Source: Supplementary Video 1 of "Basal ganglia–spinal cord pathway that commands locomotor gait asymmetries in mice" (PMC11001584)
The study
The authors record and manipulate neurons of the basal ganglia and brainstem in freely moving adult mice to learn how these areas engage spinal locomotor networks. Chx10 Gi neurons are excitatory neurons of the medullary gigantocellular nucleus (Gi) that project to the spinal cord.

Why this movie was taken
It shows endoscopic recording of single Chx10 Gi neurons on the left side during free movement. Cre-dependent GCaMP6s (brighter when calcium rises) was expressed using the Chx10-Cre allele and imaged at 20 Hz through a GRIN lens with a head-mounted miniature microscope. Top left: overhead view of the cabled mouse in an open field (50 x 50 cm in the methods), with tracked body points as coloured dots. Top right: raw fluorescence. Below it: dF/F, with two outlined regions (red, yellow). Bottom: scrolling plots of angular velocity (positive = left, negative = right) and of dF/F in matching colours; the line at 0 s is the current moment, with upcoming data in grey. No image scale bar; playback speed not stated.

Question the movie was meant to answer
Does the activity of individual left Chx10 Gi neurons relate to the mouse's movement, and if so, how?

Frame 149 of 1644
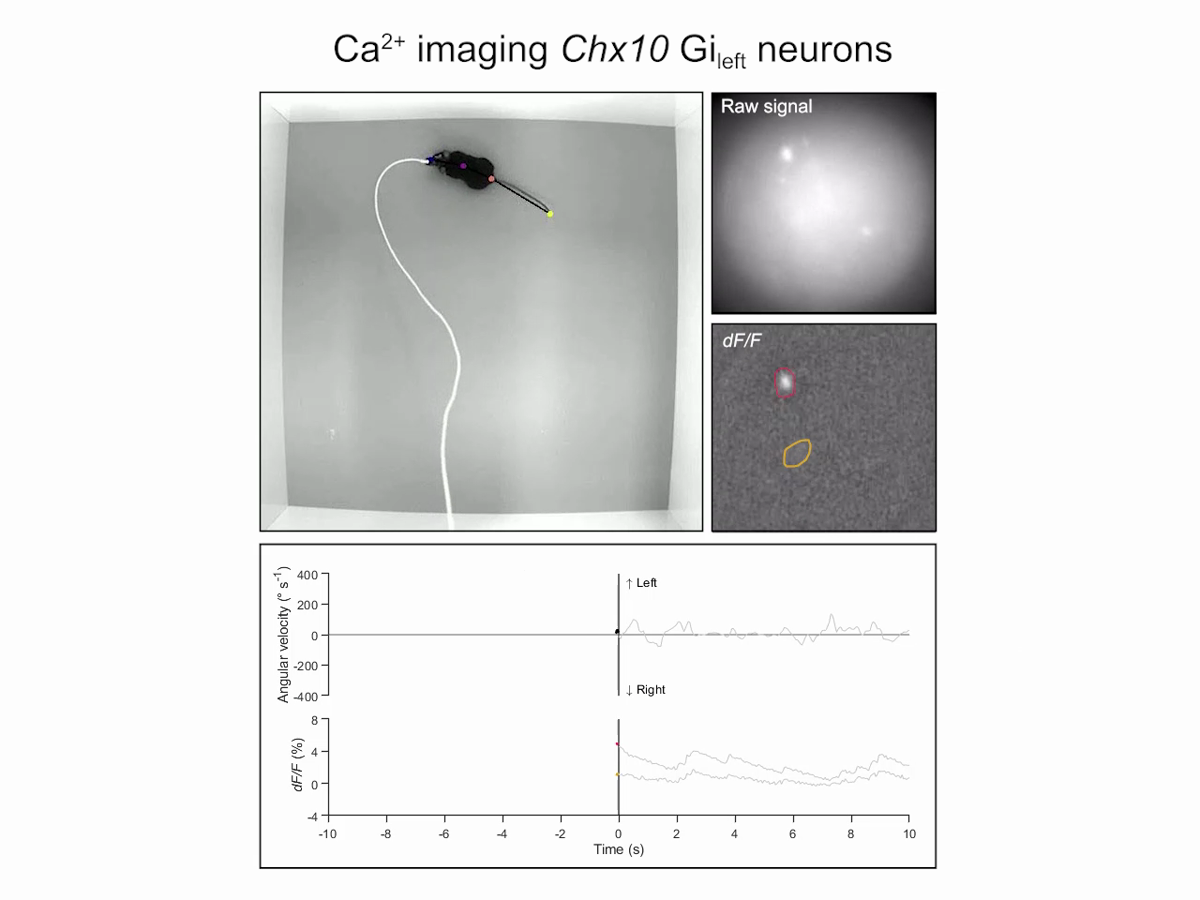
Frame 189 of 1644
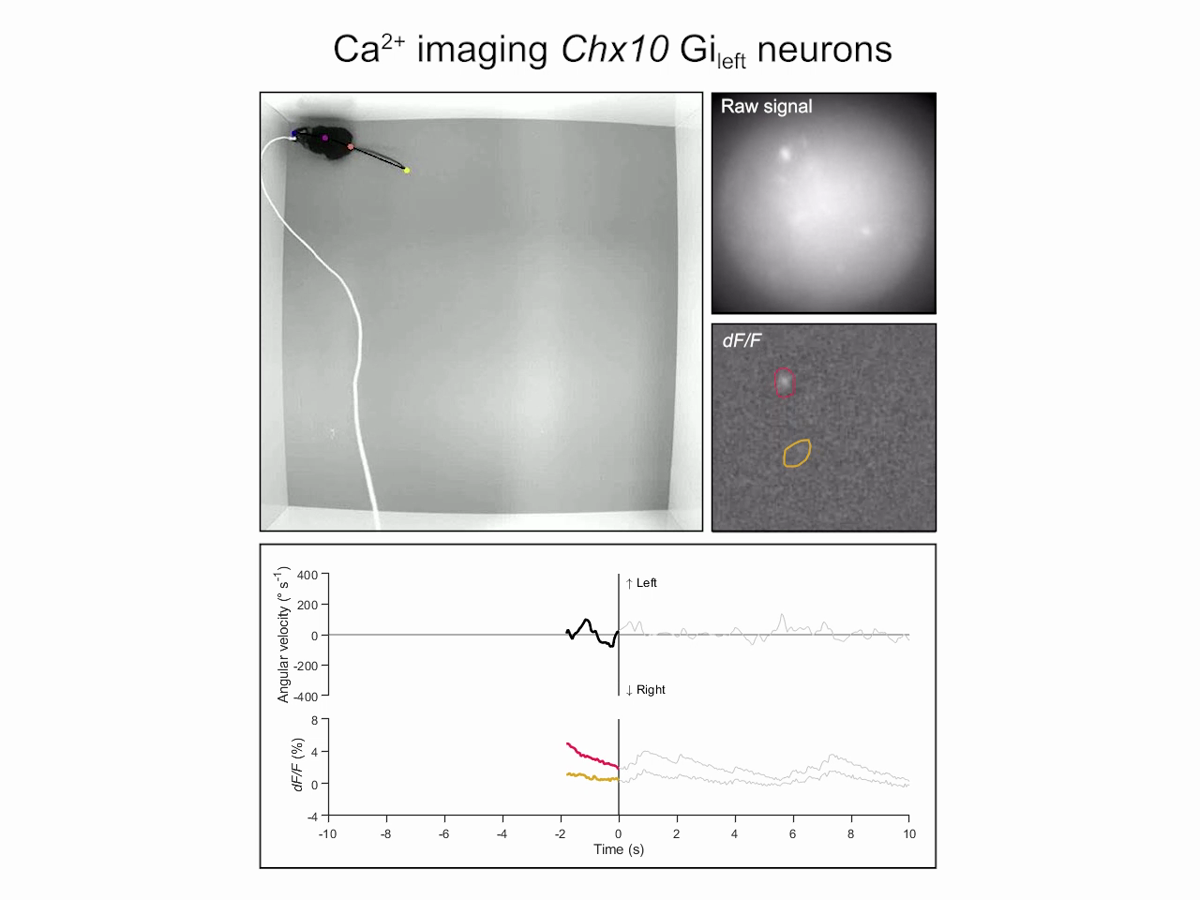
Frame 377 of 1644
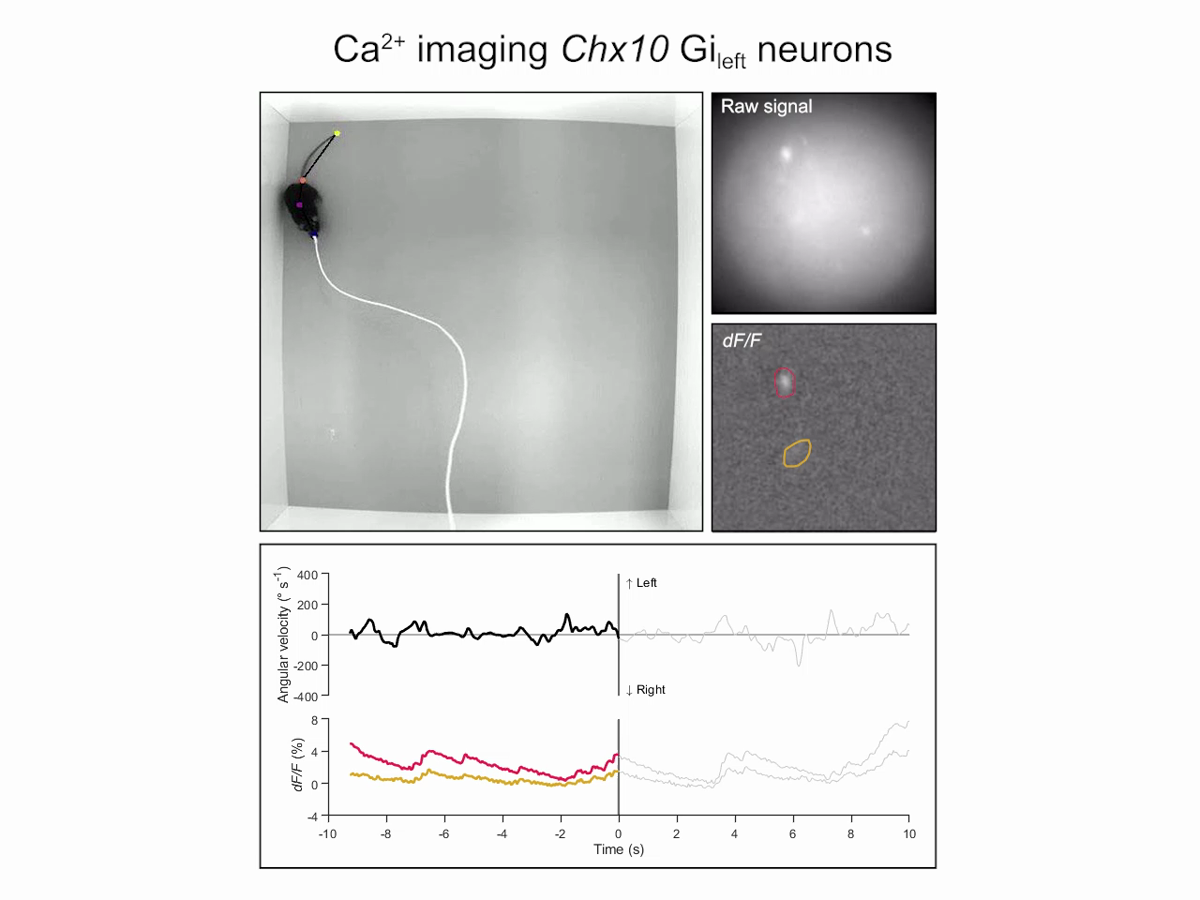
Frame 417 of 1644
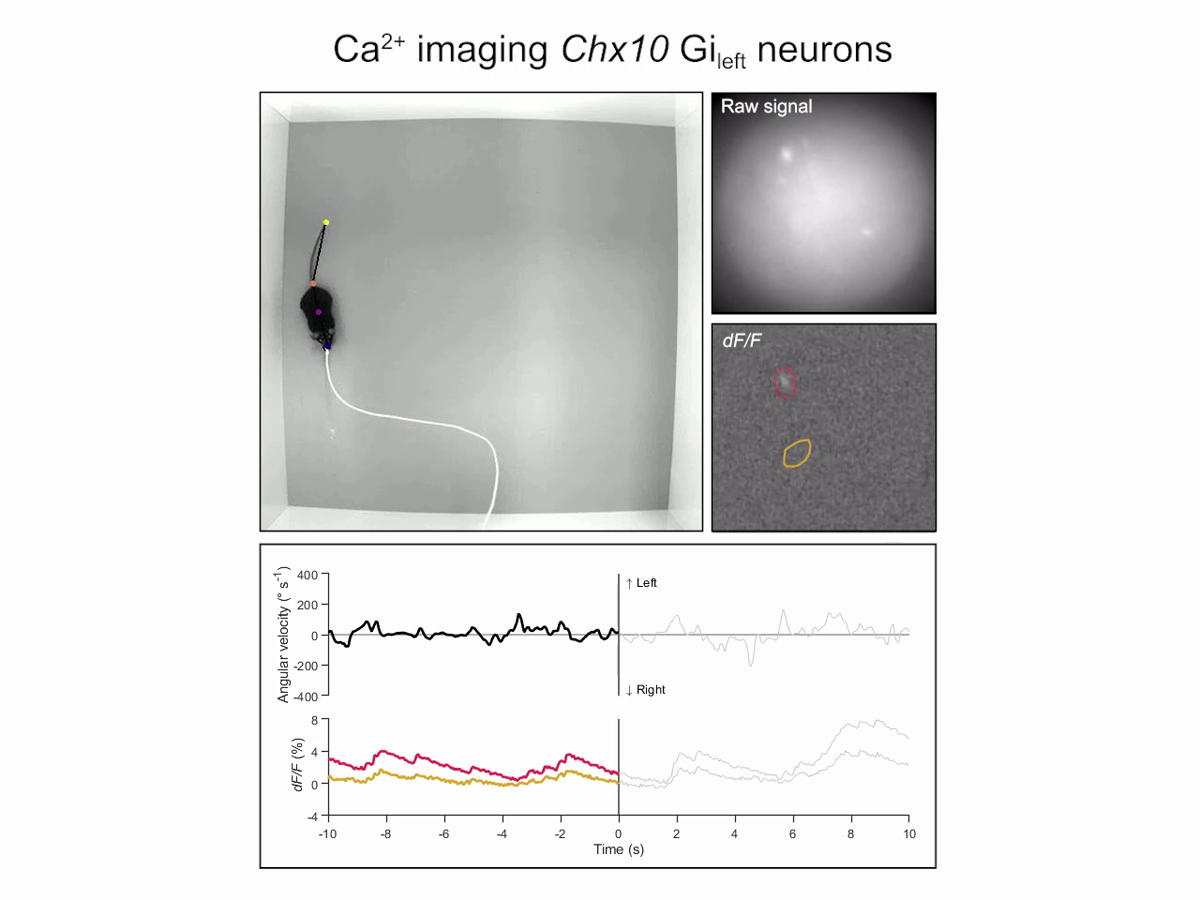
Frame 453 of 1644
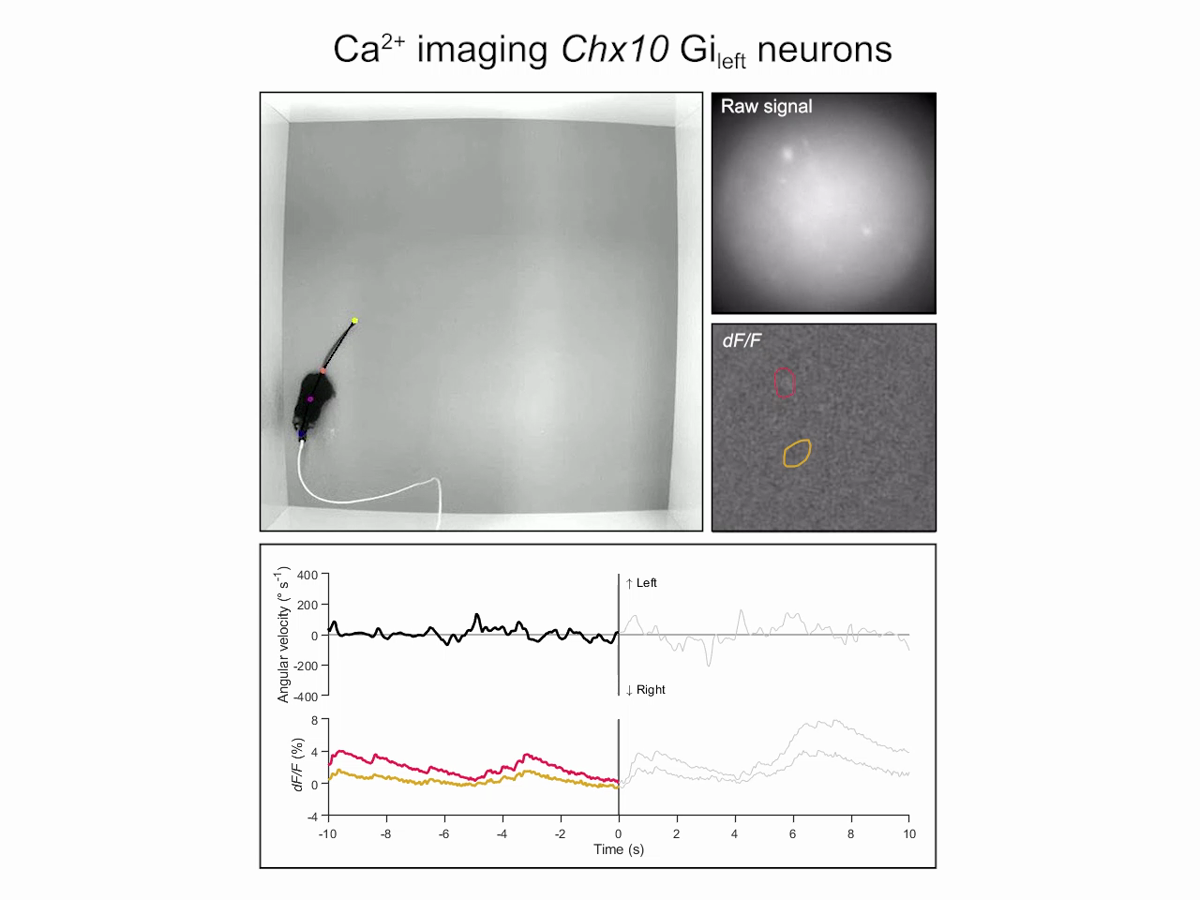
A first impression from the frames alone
Walking may gate the left-turn response: leftward rotations at speed add almost no calcium, while small bends made nearly in place add a lot. Seen: the left swing of about 100°/s and 35° made while walking (149-189), the drift after the big turn (661-681) and the corrections during the fastest walk (949-969) bring no clear step. Bends made nearly on the spot at 60-130°/s (about 890-897, 1001-1044, 1577-1597) raise the stronger cell by about 1.6-3%. The earlier summary measured about 0.1% for six rotations above 8 cm/s and about 1.3% for twelve small ones below 4 cm/s. A high starting calcium load is not enough to explain this, because the cell adds more calcium on top of 4-5% at 949. Known: other work describes Chx10 (V2a) Gi cells with different spinal targets, some tied to head orienting and some to locomotor arrest. Inference: these two cells may command head-trunk bending, with steering within a stride left to other cells. Exceptions: steering episodes at 1214-1253 do recruit them, though the first came during a brief slowing, and most walking rotations were slower.

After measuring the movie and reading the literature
Turn-linked brainstem cells stay silent during brisk walking
In one minute from one mouse, two left brainstem cells added calcium in 16 of 17 left swings made while standing or walking slowly, but in none of 8 mostly small left swings made while walking faster than about 8 cm per second.

The decisive test, large left turns made at speed in several mice, cannot be run: no movie contains them. The cause of what follows is therefore untested.

When this mouse rotates left, both outlined cells add calcium in proportion to the rotation (r = 0.79 near zero lag), which is the source paper's own result. The question is whether walking breaks the link.

At the fast end, it appears to. Of 29 left swings, 8 of 8 above 8 cm/s added less than 0.5% in the red cell, against 1 of 17 below 4 cm/s and 0 of 4 between. In the opening swing (153-171, 39°, 97°/s, about 12 cm/s) both traces simply decay; eight slow swings of similar angle and peak add 0.6-3.7%. The interaction of speed and rotation exceeds 2,000 circular shifts of speed, and stays without the opening frames or with large rotations removed. The cells share almost all their variance (r = 0.95), so this is one observation in one mouse.

The broader claim that walking gates the response fails. At 3-8 cm/s, which is walking, gain per unit of rotation equals that at rest. Steering at 1221-1242 recruits the cells and is no exception.

Several measurements count against the fast effect. Seven of eight fast swings peak at 57°/s or less, and the smallest slow matches add only -0.2 to 0.9%. Speed alone does not rank-correlate with entry (P = 0.30). Ten frames at 8-12 cm/s do show entry, so the cutoff is uncertain. Five of 17 slow swings add 1% or less, one of them at 121°/s. Only 0.72 s of brisk walking has left rotation above 40°/s. Starting dF/F, deceleration and image motion do not explain the gap; mild suppression in straight progression may contribute.

The proposal that these cells command head-trunk bending, with steering left to others, is not supported: across swings hind-body rotation weighs more than bending, and the largest entries accompany 119-151° of hind-body rotation.

Videos 2 and 3 are photometry, with left turns at about 2-10 cm/s. Mice may slow to turn, as they do when the upstream pathway is stimulated (Fig. 4g), confounding speed with turn type.

I found no sorting of Gi calcium by speed in the source. The nearest related work shows stop-linked V2a cells in mice and separate steering circuits in zebrafish. What remains is a testable hint for these two cells: small corrections in brisk walking may bypass them.

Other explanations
1. Small-swing threshold. For: fast swings are slower in rotation (52 versus 89°/s), and the smallest matched slow swings add only -0.2 to 0.9%. Against: the interaction remains with rotation limited to <70°/s; slow swing 1573 (52°/s) adds 2.4%; 153-171 reached 97°/s without a step. About 0.25.

2. Subtractive suppression in straight walking. For: the paper reports decreases in straight events; entry is about -0.2%/s above 12 cm/s with little turning. Against: too small to hide 1-2%, and the speed term vanishes once the interaction is fitted. About 0.1, as contributor.

3. Decay or baseline artefact. For: decay after peaks is steeper than the model, which biases fast values negative, and uncorrected comparison is affected by high starting levels. Against: it cannot hide a 1-2% step; starting dF/F has no effect. About 0.07; higher for 153-171.

4. Motion or focus artefact. Against: shifts at most 1.7 px, motion no larger when fast (0.27 versus 0.39 px), raw cell brightness follows red (r = 0.92), no duplicate frames. About 0.03.

5. Head-trunk bending command, steering left to other cells (first reader). For: bend change contributes across swings. Against: hind-body rotation weighs more (1.64 versus 0.95%); the largest entries, 8-9%, accompany 119-151° of hind-body rotation. Frame by frame neither separates from snout rotation. Not supported.

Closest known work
Nearest opened: PMC11001584 (source): same cells and left-turn coding, decrease in straight events. Left as new: the absent response in 8 of 8 left swings above 8 cm/s.
PMC7821901 (opened): micro-endoscopy of Chx10/V2a Gi cells in freely moving mice; many active at locomotor arrest, others at starts or grooming, some weakly related to speed or deceleration before stopping. Same class and locomotor-state dependence; differs in that the passages I read do not analyse rotation and name orienting as untested.
PMC11968878 (opened): zebrafish, separate V2a circuits for fast steering and slow exploratory turns; steering recruitment follows direction change more than locomotor frequency. Similar division of labour; differs in species and behaviour.
Mouse papers on Chx10 Gi asymmetry (source ref. 23) and projection-defined Chx10 Gi subsets (thought to be ref. 28) did not come up in searches; one id tried from memory was not in the collection. They could already contain a speed analysis.

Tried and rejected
Starting dF/F (no effect); deceleration or stop coding (no effect); net heading change over 1.5 s (contributes, interaction remains); motion, defocus, duplicate frames; bend rate versus hind-body rotation rate frame by frame (neither reliable); a gate acting already at 3-8 cm/s (rejected); dependence on the opening frames or on large rotations (interaction remains); Videos 2 and 3 (no brisk left turn, photometry only).

